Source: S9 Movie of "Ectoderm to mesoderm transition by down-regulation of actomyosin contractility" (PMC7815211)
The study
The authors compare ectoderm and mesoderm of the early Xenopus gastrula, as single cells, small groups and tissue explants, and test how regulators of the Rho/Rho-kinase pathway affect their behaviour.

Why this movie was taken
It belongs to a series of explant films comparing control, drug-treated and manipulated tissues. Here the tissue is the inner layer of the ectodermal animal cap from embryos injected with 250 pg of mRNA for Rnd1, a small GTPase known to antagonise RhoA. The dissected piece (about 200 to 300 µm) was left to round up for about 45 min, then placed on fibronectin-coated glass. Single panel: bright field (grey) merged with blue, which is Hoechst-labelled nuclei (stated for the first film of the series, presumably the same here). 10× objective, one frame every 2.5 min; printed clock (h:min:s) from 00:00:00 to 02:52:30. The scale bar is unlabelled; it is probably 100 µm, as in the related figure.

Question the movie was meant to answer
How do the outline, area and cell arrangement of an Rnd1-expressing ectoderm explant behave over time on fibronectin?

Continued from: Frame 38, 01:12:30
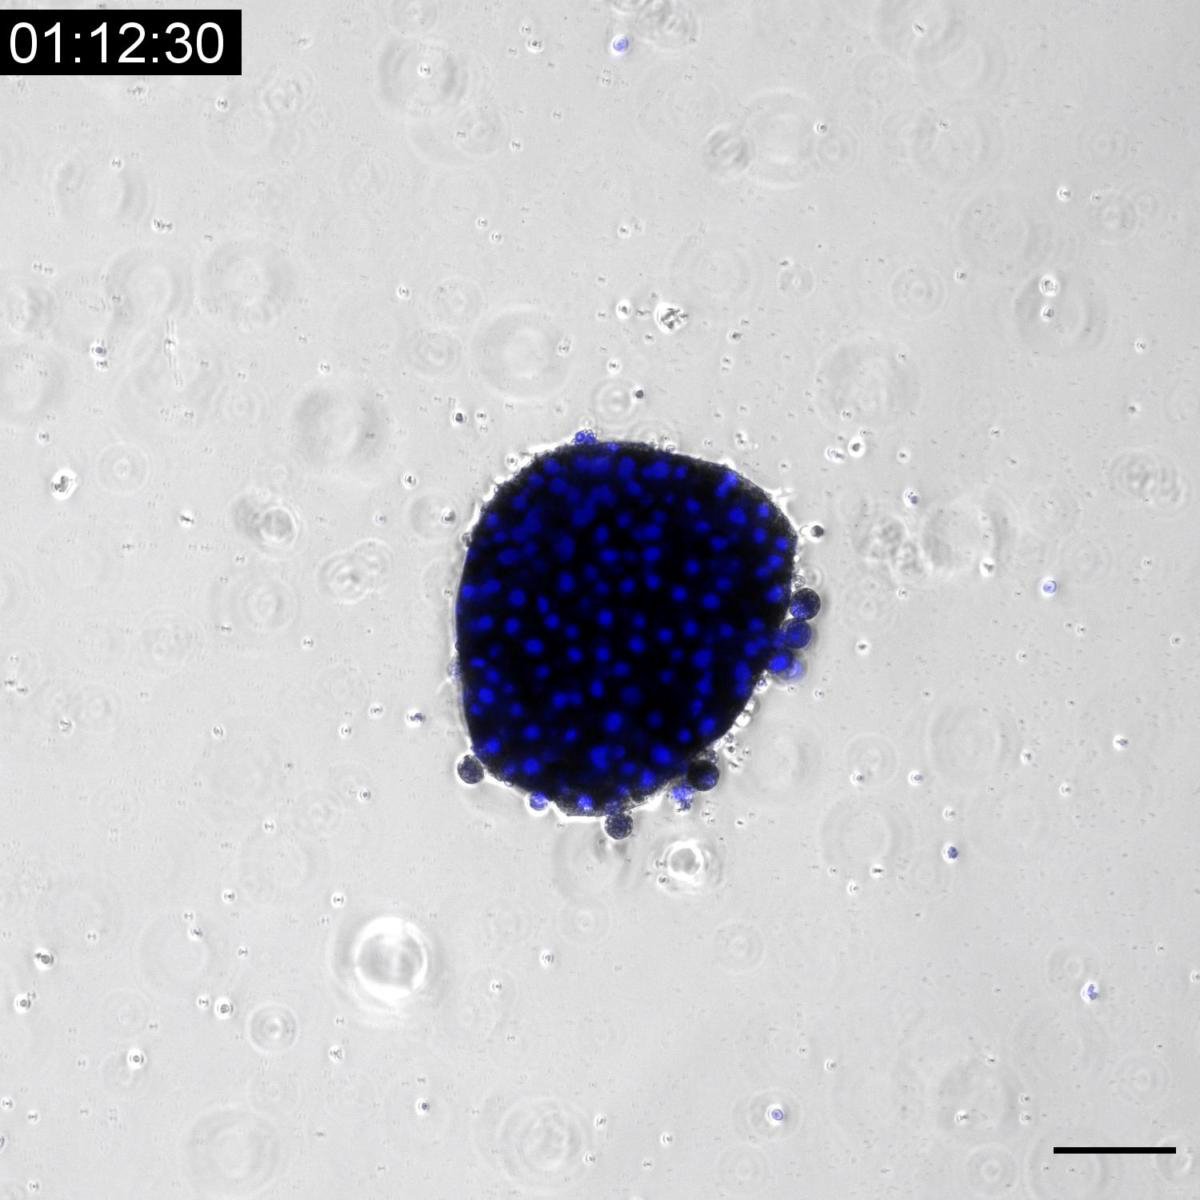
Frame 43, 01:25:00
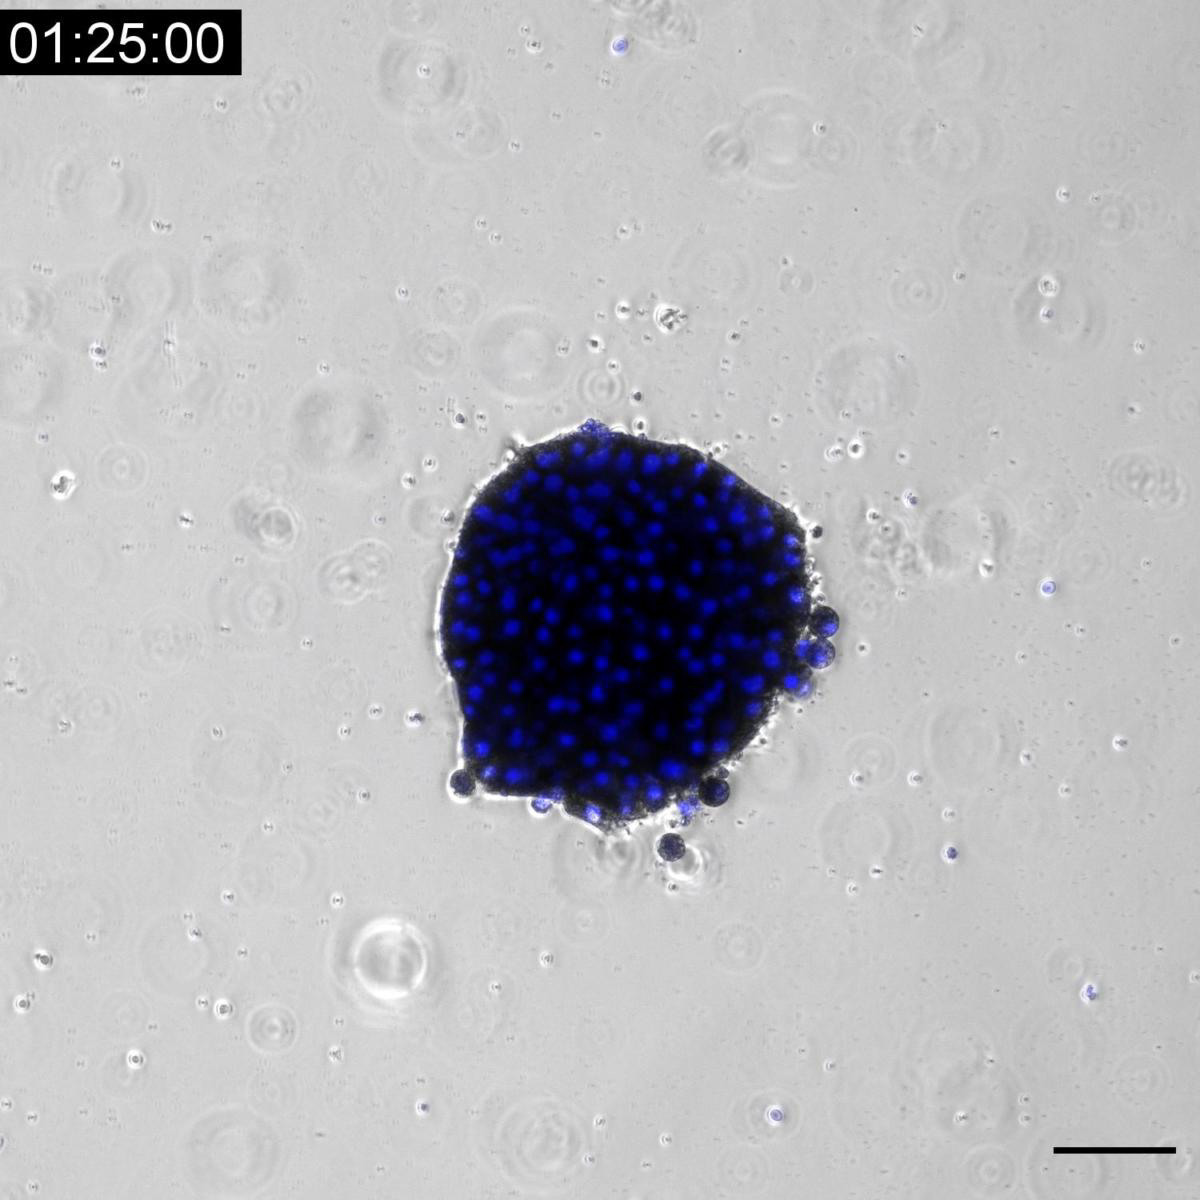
The explant is now spreading on the fibronectin: its margin advances on nearly all sides at once, so projected area rises by roughly a tenth or more in 12.5 min. A roll or slide would move one side out and the other in, so this supports real adhesion and revises the earlier view that the tissue had not committed. The gain is gradual and persists to 1:25, without the earlier retreat.

The rounded outline becomes angular, with a corner at the lower flank, a shallow concavity beside it and a grainy, pointed lower margin. Cells probably grip at those points while tissue tension pulls the edge inward between them. Reduced RhoA signalling may have softened the cortex enough to permit this, but there is no control here.

The tissue moves out as one body, with its flank cells carried along. One round cell below the lower margin separates between 1:17:30 and 1:20 and drifts away, an isolated loss. The core remains opaque and multilayered.

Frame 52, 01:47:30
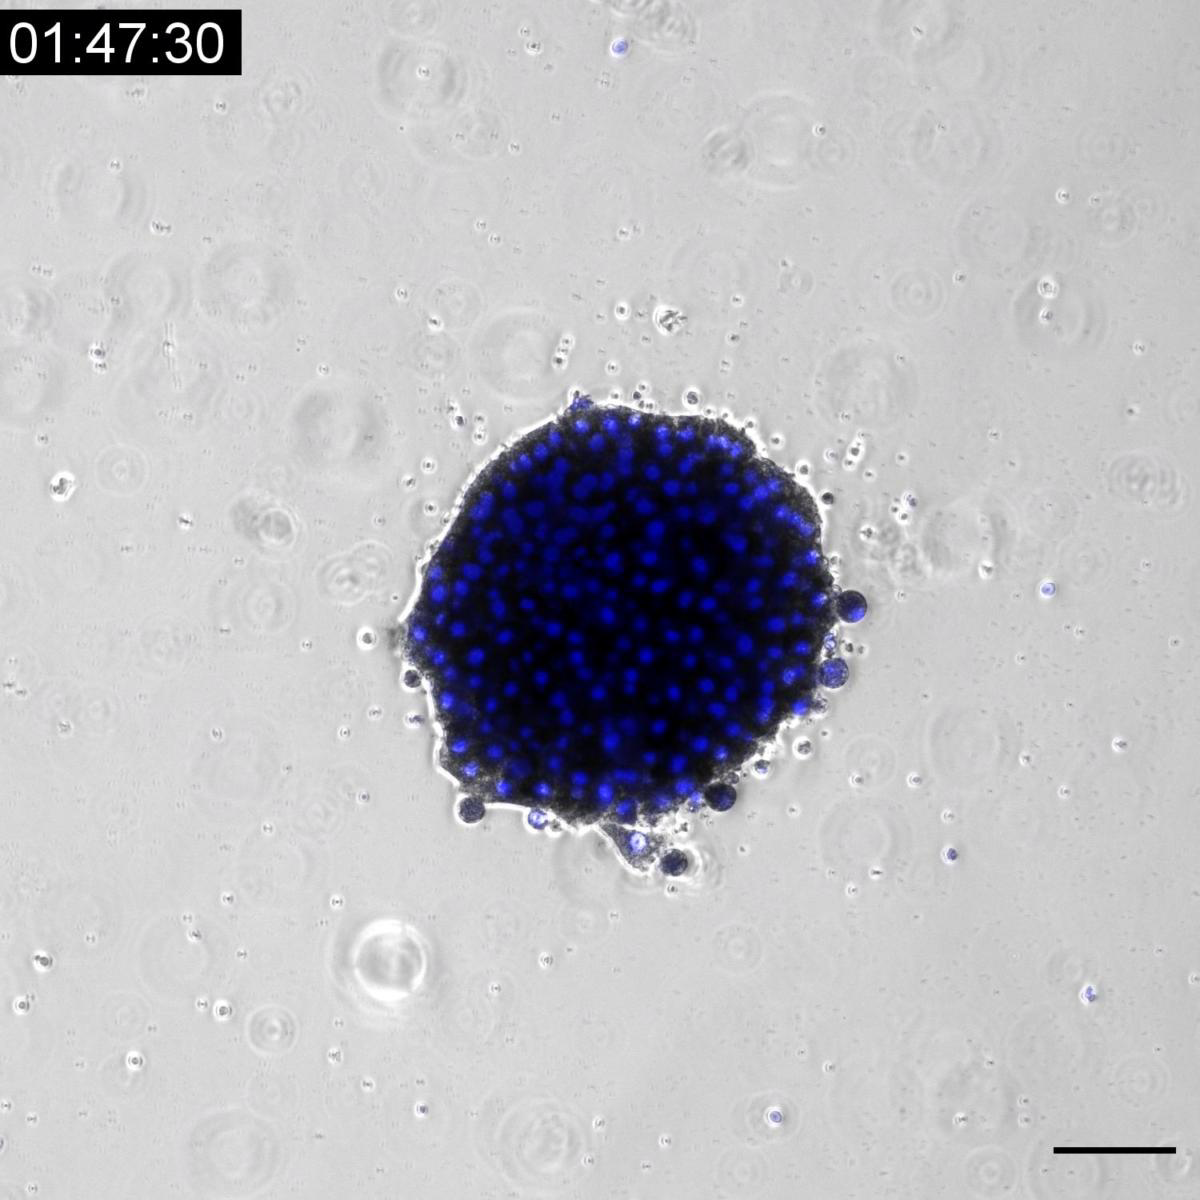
The explant is now clearly spreading. Its cells grip the fibronectin and draw the mass outward and flatter, with projected area up by roughly 20% in 22.5 min and no overall retreat. The flank opposite the loose cells and the upper shoulder beside them gain most, each about 25–30 µm, so the shoulder that formed early is now part of the general advance. Most of the rim turns from opaque to grainy and translucent, with sharper nuclei, so the tissue is probably thinning there while the core stays multilayered.

The lower margin gives the first direct evidence of cell flattening: between 1:30 and 1:35 a marginal cell extends into a thin, tapering wedge with its nucleus visible inside. It then broadly holds that shape, still joined to the tissue, which points to stable adhesion rather than the earlier cycling.

The concavity on the lower flank fills in as the edge between the corners advances, so adhesion is probably overcoming edge tension there. Two round flank cells ride outward and move apart as the margin between them lengthens. Cohesion persists; reduced RhoA-driven contractility would fit, but remains untested here.

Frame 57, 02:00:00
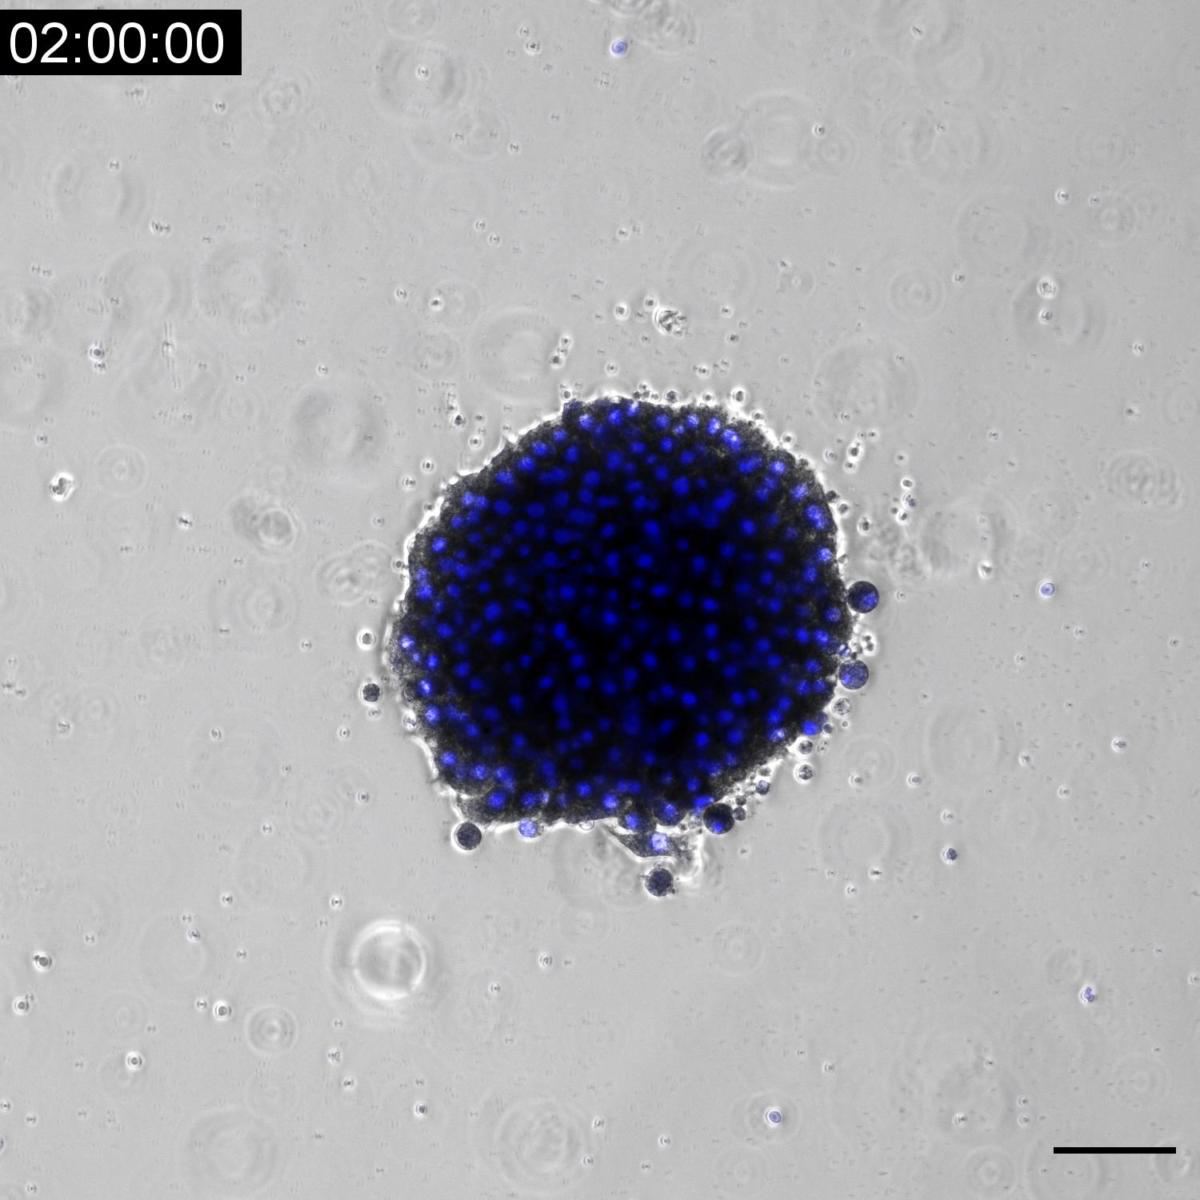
The explant keeps spreading as a coherent mass. Its marginal cells probably pull on fibronectin while cell–cell adhesion transmits that pull inward. Both flanks advance by about 15 µm and projected area grows by roughly a tenth in 12.5 min, at least as fast as before. The upper margin gains little, so adhesion or resistance differs around the edge. The translucent, grainy rim extends around more of the margin, with distinct nuclei inside it, which suggests continued thinning; the core remains opaque and multilayered.

At the lower margin the wedge-shaped cell becomes polarised along the tissue edge. From 1:57:30 it lays down a broad, ragged front on the side toward the loose cells and leaves a thinning tail on the other, while its nucleus shifts about 20 µm toward that front. This is the form of a crawling cell, still in contact with its neighbours, so the wedge is less fixed than the previous note implied.

Most round surface cells ride outward with the margin, but one at the flank opposite the loose cells jumps about 20 µm away between 1:57:30 and 2:00. It was probably only weakly attached, and its loss does not amount to dispersal.

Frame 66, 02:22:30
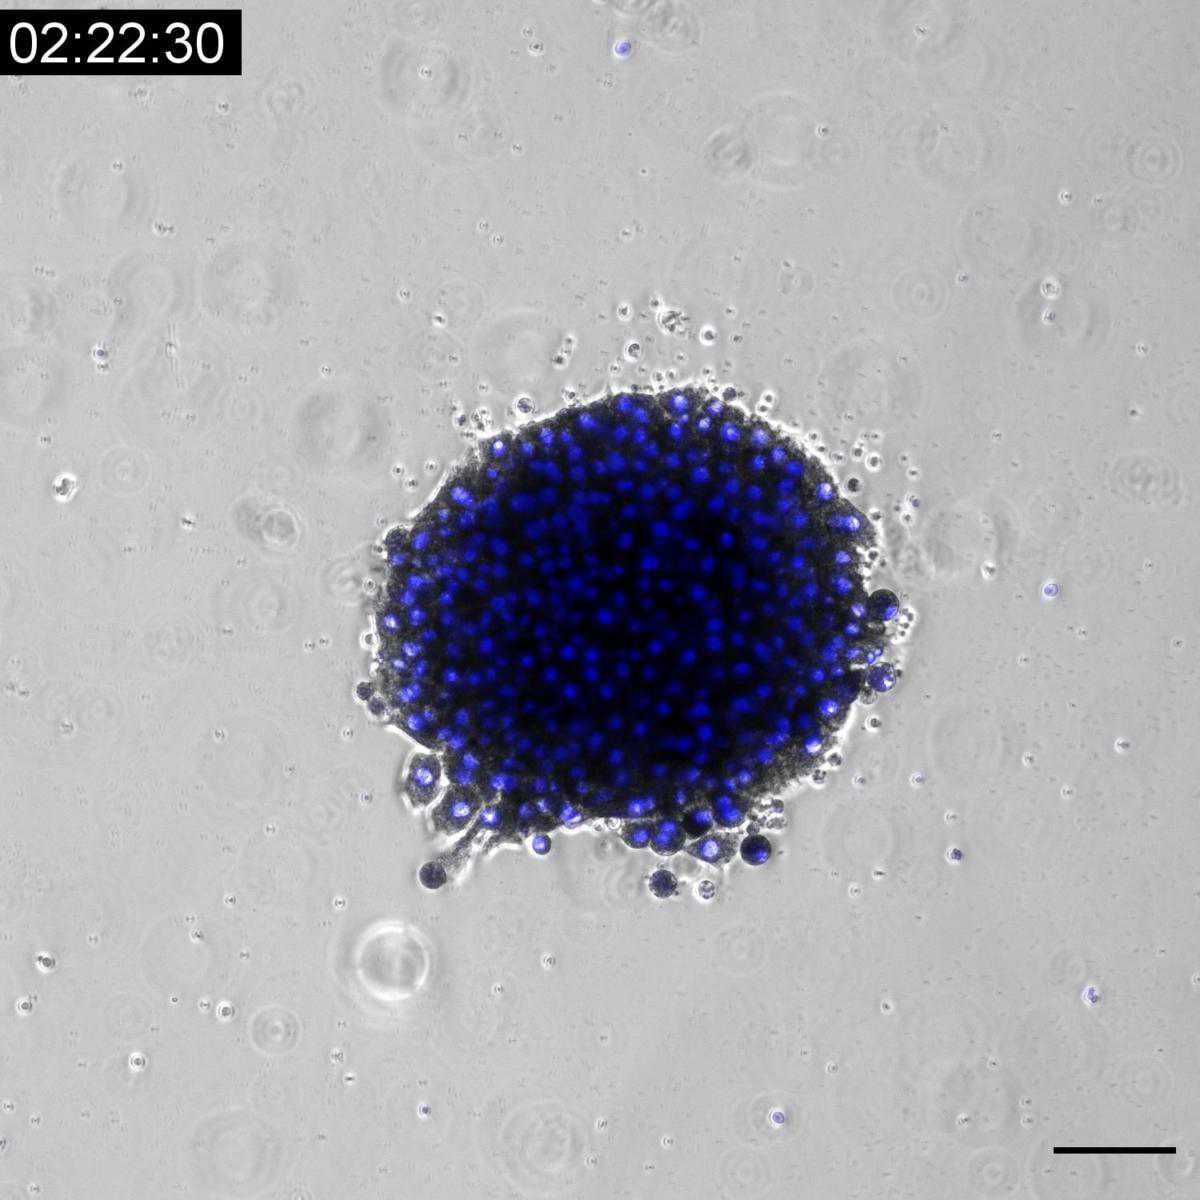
The explant keeps spreading, and cells at its lower edge now begin to move as individuals. Projected area grows by roughly 15% in 22.5 min, mostly because both flanks advance by about 20 µm, while the upper margin gains little.

At the corner opposite the loose cells, a small protrusion appears by 2:07:30. By 2:15 several cells there are separately outlined, with clefts between them, and by 2:20 one stretches into a narrow process that reaches the round cell beyond the edge. These cells probably grip fibronectin strongly enough to strain their cell–cell contacts, though they remain joined to the tissue. Reduced RhoA signalling could allow such stretching, but no control is shown here. The lower margin between this corner and the wedge hardly advances and stays concave, so tension probably still holds it.

The wedge-shaped cell crawls about 40 µm toward the loose-cell flank, past a nearly stationary round cell. Its broad, ragged front leads, a long thin tail trails behind it at 2:17:30–2:20, and by 2:22:30 the tail has retracted and the body is compact again. That front-to-rear cycle favours active migration over passive pulling by neighbours. The core remains opaque and multilayered.

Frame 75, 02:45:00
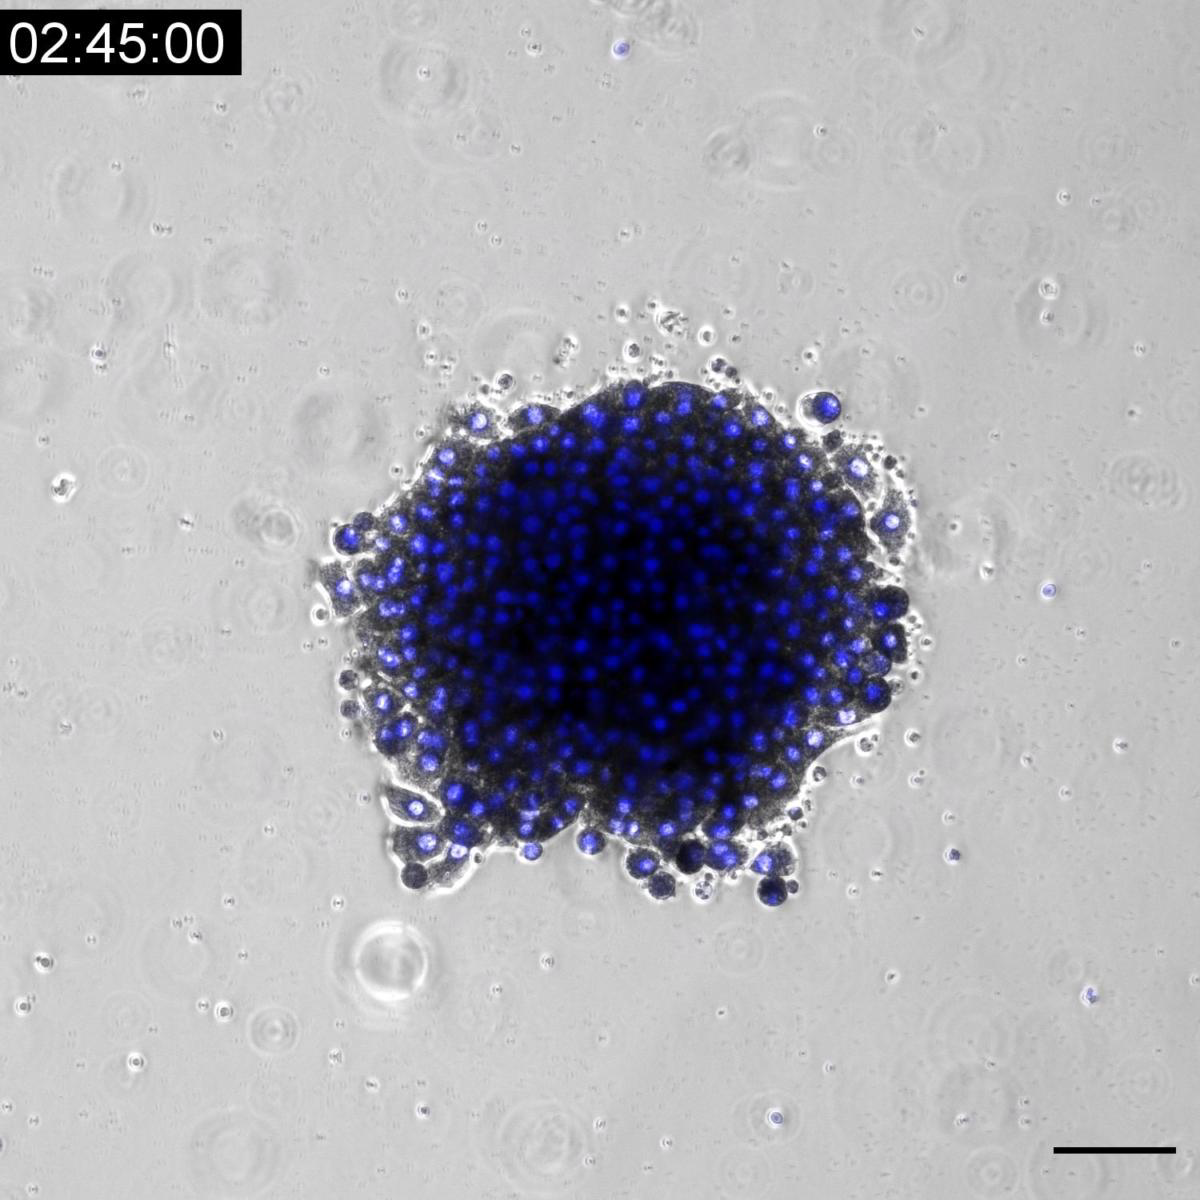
The explant keeps spreading, but its rim is now loosening into individually outlined cells. Projected area grows by roughly 15%, most strongly at the upper shoulder beside the loose cells (about 30 µm) and along the flank opposite them (20–25 µm), while the top of the upper margin still gains little. The first spread-out cell stands clear at that shoulder by 2:27:30, and by 2:35 single cells bulge out with clefts between them on both flanks and both shoulders, so the previous note's individual behaviour is no longer confined to the lower edge. Matrix grip probably now strains cell–cell contacts around much of the rim.

At the lower corner opposite the loose cells, the narrow process broadens by 2:30 as a nucleus-bearing cell body occupies it, and its polygonal neighbour later narrows into a spindle, consistent with active crawling. By 2:45 a cleft cuts inward between this lobe and the wedge group, probably where opposing pulls part the edge.

A round cell also emerges beside the upper shoulder between 2:40 and 2:45, but the opaque core stays cohesive and multilayered. Reduced RhoA-driven tension could explain this partial loosening, though no control is shown.

